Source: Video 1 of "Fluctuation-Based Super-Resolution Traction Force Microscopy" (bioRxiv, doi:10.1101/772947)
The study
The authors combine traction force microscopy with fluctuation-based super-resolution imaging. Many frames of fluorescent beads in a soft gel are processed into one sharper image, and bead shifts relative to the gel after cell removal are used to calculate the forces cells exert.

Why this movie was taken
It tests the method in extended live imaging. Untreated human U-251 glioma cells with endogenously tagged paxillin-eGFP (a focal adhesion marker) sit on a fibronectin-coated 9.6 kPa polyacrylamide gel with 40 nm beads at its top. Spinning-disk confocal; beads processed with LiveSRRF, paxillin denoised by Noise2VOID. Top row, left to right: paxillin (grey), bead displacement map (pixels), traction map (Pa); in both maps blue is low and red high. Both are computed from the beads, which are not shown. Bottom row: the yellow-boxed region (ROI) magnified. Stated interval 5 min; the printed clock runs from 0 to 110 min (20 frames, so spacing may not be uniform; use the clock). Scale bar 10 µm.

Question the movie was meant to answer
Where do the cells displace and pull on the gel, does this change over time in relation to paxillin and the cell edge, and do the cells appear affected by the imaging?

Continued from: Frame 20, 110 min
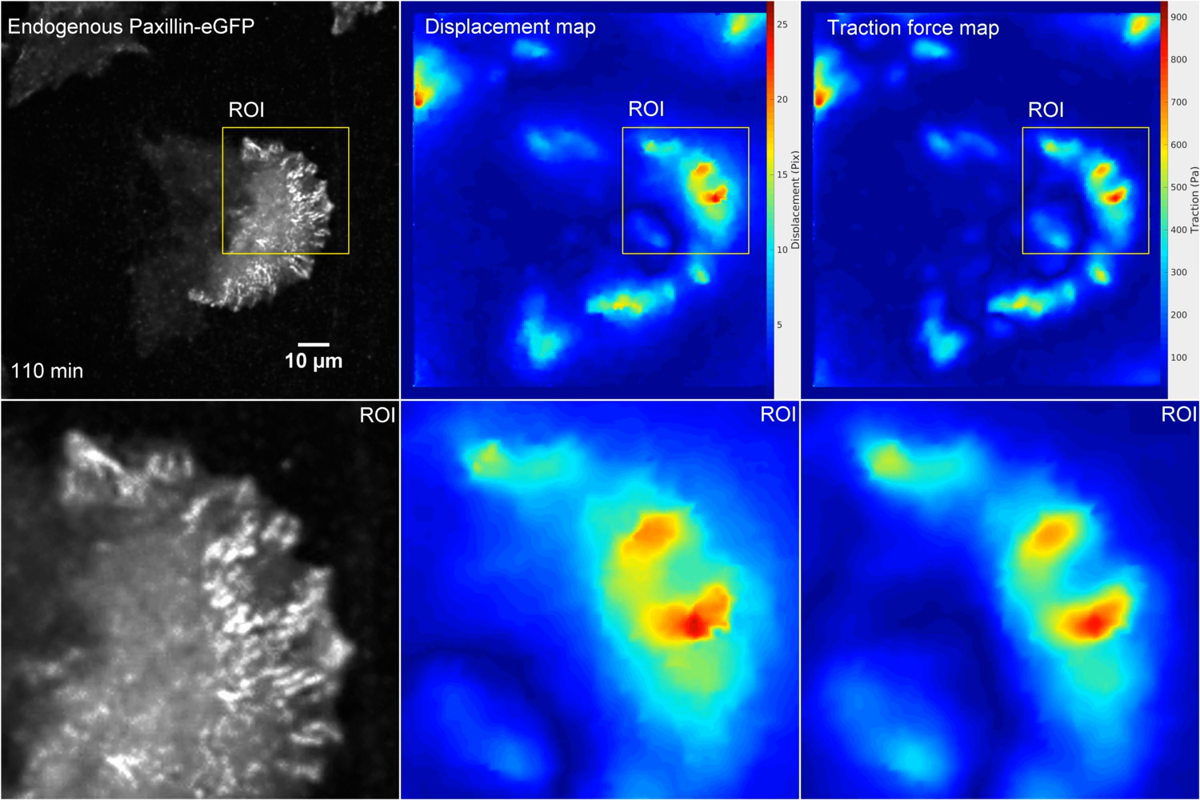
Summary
Glioma cells couple contractile actin to the gel through paxillin-containing adhesions. In general, myosin loads these adhesions while actin polymerization advances the edge. At 0 min the bright cell pulls beneath its convex rim, at about 850–900 Pa. By 10 min its wing beside the dim neighbour narrows to a point whose traction doubles to about 600 Pa; by 15 min that point has released while the opposite margin advances, so the cell polarizes. By 35 min it is a smoother fan, with the ROI peak down to about 650–700 Pa and spread along the flank. Advance nearly stalls by 70 min, when bulge adhesions form parallel streaks and traction there concentrates to about 800 Pa. From 85 to 110 min the bulge holds near 800 Pa, shoulder traction rises from about 530 to 670 Pa as inner streaks strengthen and the rim scallops, and a new adhesion bundle at the upper rear corner loads from about 320 to 520 Pa. The neighbour withdraws its far margin by about 18 µm by 50 min, grips at a new lower end, and repeatedly extends and retracts its upper end, pulling at about 650 Pa at 85 min. Adhesion maturation, release and shifting myosin tension probably explain these changes.

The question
Partly answered. The bright cell displaces and pulls on the gel mainly in patches a few micrometres behind its front, at its trailing corners and, more weakly, at inner adhesions (0, 35, 110 min). Traction changes over time: it broadens during advance (35 min), then focuses as the edge stalls (70–110 min). The 80 min traction panel is identical to the 105 min one and does not match its own displacement map, so it is excluded. Paxillin predicts location better than strength: traction under plaques is roughly 1.5–1.9 times that elsewhere in the cell, but plaque brightness tracks load only loosely. Organization and load rise together at the bulge (70 min), while the long-fixed plaque stays bright at 50 min as its traction falls, and disappears only by 95 min. Continued protrusion, adhesion remodelling and renewed pulling through 110 min argue against overt photodamage. However, summed traction falls by about 40% by 75 min and then levels off, in displacement as well as traction. Reshaping and turnover could cause this, but without an unimaged control a subtle imaging effect cannot be excluded. The maps show magnitude, not direction.

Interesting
1. The bright cell releases its side beside the neighbour while advancing on the opposite side (0–35 min), and its upper rear corner does the same later (70–85 min). This resembles contact inhibition of locomotion, in which neural crest cells lose adhesions and traction near the contact [PMC5988567]. The neighbour, however, does not retreat: it withdraws its far margin and follows. Confidence is low: this is one pair, and contact is not resolved. Test: compare isolated and paired cells with a membrane label, then block N-cadherin or Src/FAK signalling.

2. The dim neighbour pulls at about 650 Pa with faint paxillin (85 min). It may carry fewer tagged alleles, or use small or out-of-focus adhesions. The mismatch is clear; its cause is not. Test: stain total paxillin and vinculin, and genotype the clones.

3. The bulge's main traction focus stays within about half a micrometre from 70 to 110 min while the nearby rim scallops, and the shoulder gains load as its rim draws back. Stable adhesions may act as anchors between which the edge sags. Confidence is moderate for the pattern, low for the mechanism. Test: image actin and myosin with a talin or vinculin tension sensor, then inhibit myosin locally.

